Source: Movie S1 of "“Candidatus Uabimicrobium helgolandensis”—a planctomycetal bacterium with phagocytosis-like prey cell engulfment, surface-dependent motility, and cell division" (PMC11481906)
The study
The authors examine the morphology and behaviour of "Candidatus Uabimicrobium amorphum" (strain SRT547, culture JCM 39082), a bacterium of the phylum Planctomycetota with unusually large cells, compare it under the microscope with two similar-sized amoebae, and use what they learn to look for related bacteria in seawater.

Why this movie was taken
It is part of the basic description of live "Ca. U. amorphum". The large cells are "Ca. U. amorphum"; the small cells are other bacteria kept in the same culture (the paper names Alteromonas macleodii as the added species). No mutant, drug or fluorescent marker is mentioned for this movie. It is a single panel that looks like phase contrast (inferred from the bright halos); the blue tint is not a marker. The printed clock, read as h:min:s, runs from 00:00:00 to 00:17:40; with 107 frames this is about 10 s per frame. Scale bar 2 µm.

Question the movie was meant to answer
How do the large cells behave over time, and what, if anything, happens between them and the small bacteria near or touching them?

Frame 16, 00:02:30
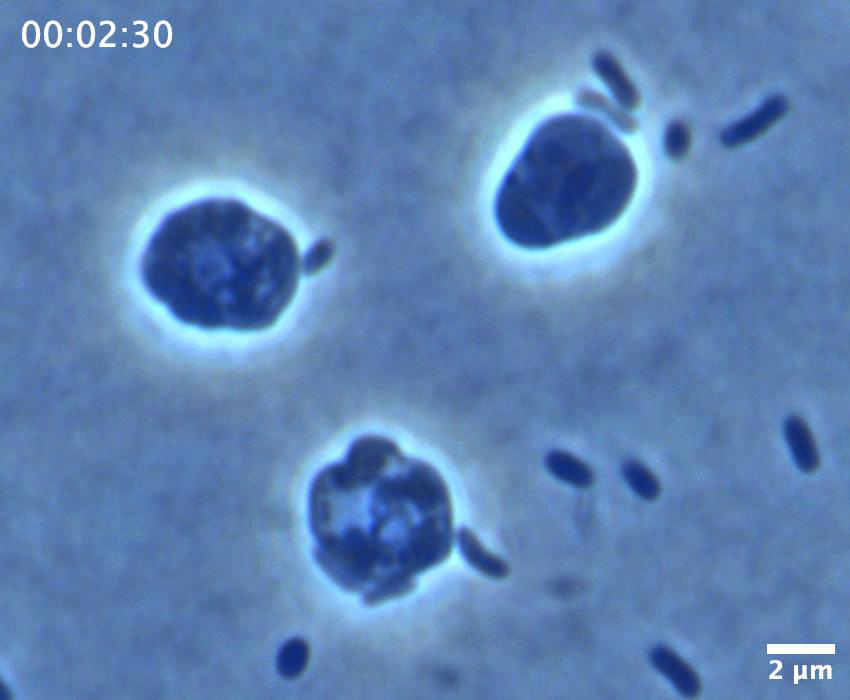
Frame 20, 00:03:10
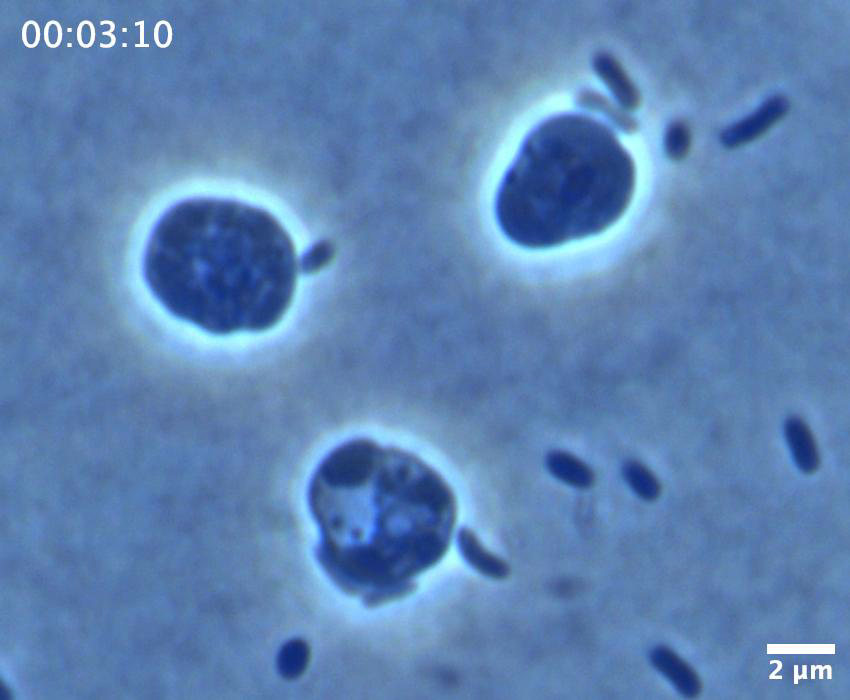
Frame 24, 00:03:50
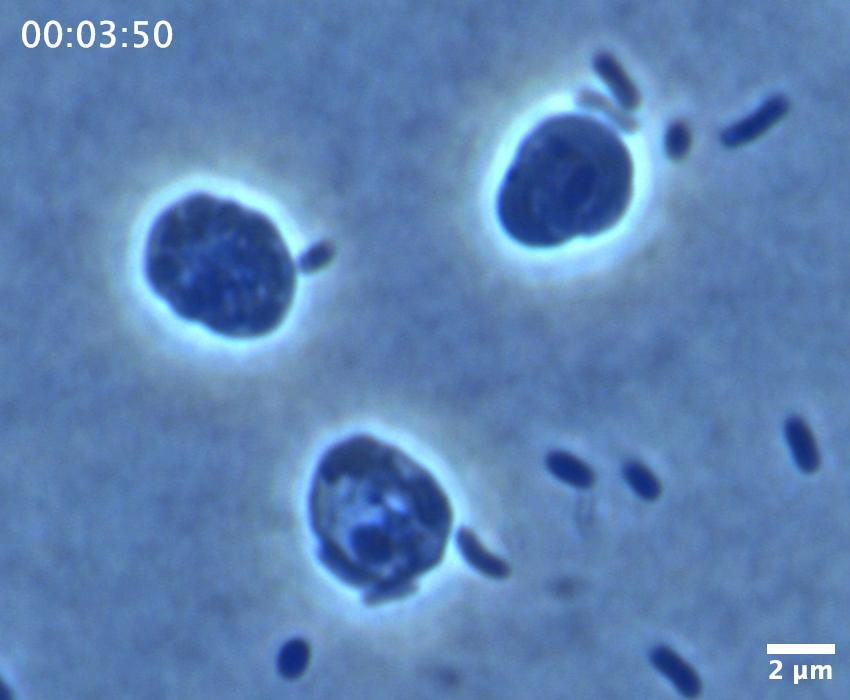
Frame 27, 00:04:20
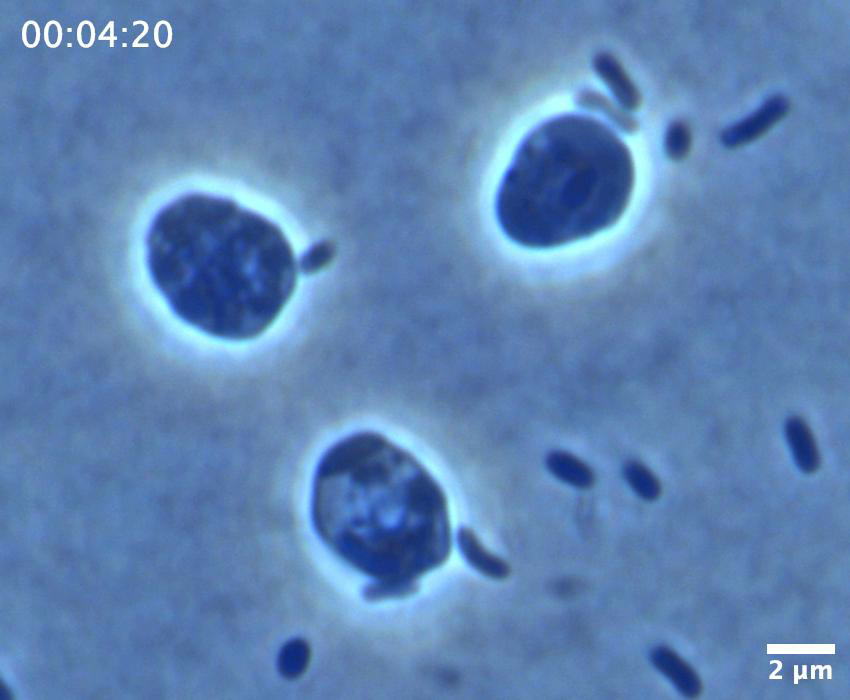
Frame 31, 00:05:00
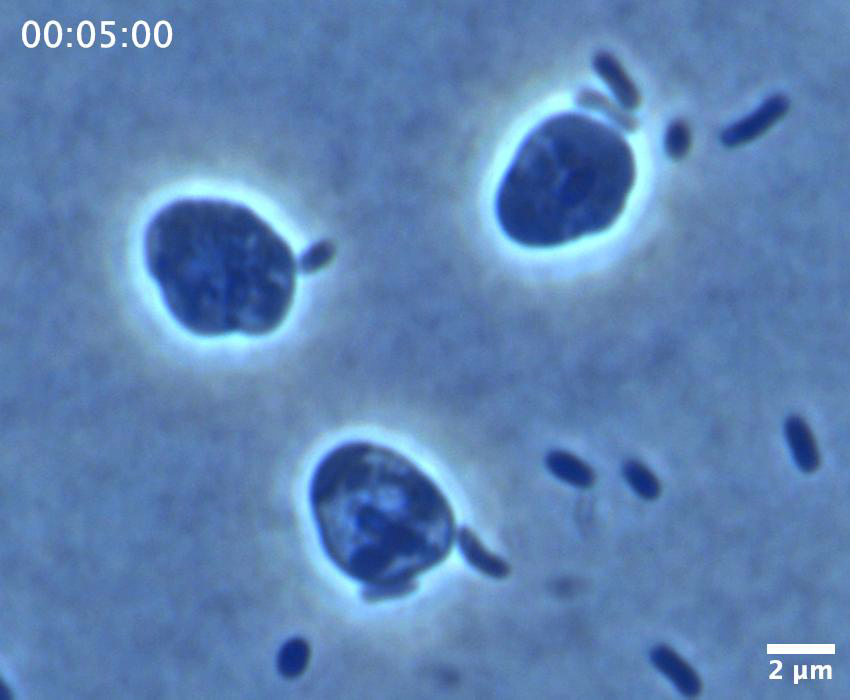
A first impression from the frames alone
A pale body lying along the flank turns dense and is taken into the outline side-on. Frames: the flank body stays nearly fixed and pale from 0:00, a deep cleft opens at its end at 2:50-3:00, it becomes as dense as cytoplasm from 3:20, and the smooth margin sweeps in past its old place by 4:20 with nothing left on the glass. A rod-like body about 2 µm long with similar tilt lies in the pale interior from about 5:20. Inference: a second, lengthwise mode of uptake, beside the pole-first one. The pale-to-dense change may mark the moment predator cytoplasm covers the body, or the body lifting into focus. A retracting envelope flap is the main rival.

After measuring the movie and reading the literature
Giant bacterium swallows prey lying along its side
In 2 of the 3 uptakes in this movie, a bacterium lying flat against a giant predatory bacterium was drawn in side-on, an event the authors already show in their Figure 1a; its darkening on the way in is no proof of a special mechanism.

The large predatory bacterium 'Ca. U. amorphum' swallows whole bacteria. The question was whether a pale strip on the lower predator's flank is prey taken in side-on, and whether its darkening means anything.

What counts against the reading comes first. Darkening is not a marker of uptake by itself: after the prey is gone, the bare margin at that site still swings between 48 and 94, as large as the change at uptake. Nor is the rod enclosed along its whole length at once: body 1 leads at its upper-left end by about 10 s, and body 2 darkens in its middle and right part while its left tip stays pale and protruding for over a minute. The margin also moves back out at times. The rod seen inside later cannot be traced to body 1, because two dark bodies are present at frames 28-29.

The uptake itself holds. A pale body about 2 µm long lies still for over three minutes; then the margin moves in by a net 0.4 µm, and where the body lay there is only halo, 173 against 78. In frames 24-26 it is a clear dark curved rod, at 27 behind a smooth edge. Free bacteria and background are constant. The same predator repeats this with a second body, missed by the first reader, which ends as a 1.85 µm rod enclosed parallel to the margin at frames 98-99. So 2 of 3 uptakes in the movie are side-on, both in one cell. A pale body beside another predator, never taken, never darkens.

The paleness is probably mostly optical: prey near a large cell sits in its bright halo. An untouched neighbour reads 70 against 43 for the next rod out, and the curved prey 62 near against 47 far. This is inference; dark cytoplasm moving to the margin or local lift into focus are not excluded. Membrane closure is untested without labels or z-stacks.

The event is already published. Figure 1a's 0-70 s panels match frames 24-31, with arrows on this rod as prey being internalised, and the Movie S1 legend lists uptakes as lower cell, left upper cell, lower cell. Surface invagination was reported in 2019 (PMC6906331). Fig S2's image could not be opened. What remains is only that orientation went unstated: prey entered as they lay, which argues against a second mode rather than for one.

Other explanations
1. Retracting flap or lobe of the predator: about 5%. For: pale, joined to the cell, margin moves in and out. Against: stationary for minutes while a cleft opens at its end (frames 18-19); prey length; becomes a discrete rod, clearest for body 2 at 98-99; authors call it prey.

2. Prey slid under or over the predator: about 3%; phase contrast alone cannot exclude it.

3. Pale-to-dense mainly dark predator cytoplasm moving to the margin or covering the prey: about 20%. For: band at the same site later swings 48-94 with no prey. Against: discrete rod with paler material behind it at 24-26.

4. Local lift of the prey into focus: about 15%, can add to the halo effect. Whole-field focus shift: rejected.

5. A distinct lengthwise uptake mode: about 3%. n = 2 side-on and 1 pole-first, in two predators; each entered as it lay, and both side-on rods went in end-biased rather than all at once.

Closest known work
PMC11481906 (source, opened): the same event in Fig 1a and the Movie S1 legend. Left unsaid: side-on orientation and the earlier pale stage.

PMC6906331 (Shiratori 2019, opened in passages): nearest other paper; same organism, uptake by surface invagination, time-lapse Fig 1d-o, EM Fig 3d-e. Orientation not mentioned in the passages read; its figures and movies were not seen.

PMC7416115 (opened in passages): Dictyostelium needs RGBARG for elongated prey; eukaryote only.

PMC11025115 and PMC2991294 (listed in a check, not opened): shape and orientation in wrapping; background.

What is left as new: only the count of orientations, 2 of 3.

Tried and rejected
Repeated frames, drift and global focus or lamp change: not the cause. Whole-length-at-once enclosure: tested in thirds of each rod and rejected. Darkening as a stand-alone marker of uptake: rejected, bare margin at the same site varies as much. Interior rod as body 1: continuity not shown. Repeat in Movie S2: untestable. Fig S2 image: unavailable. Literature on prey orientation and Uabimicrobium uptake: no direct match.

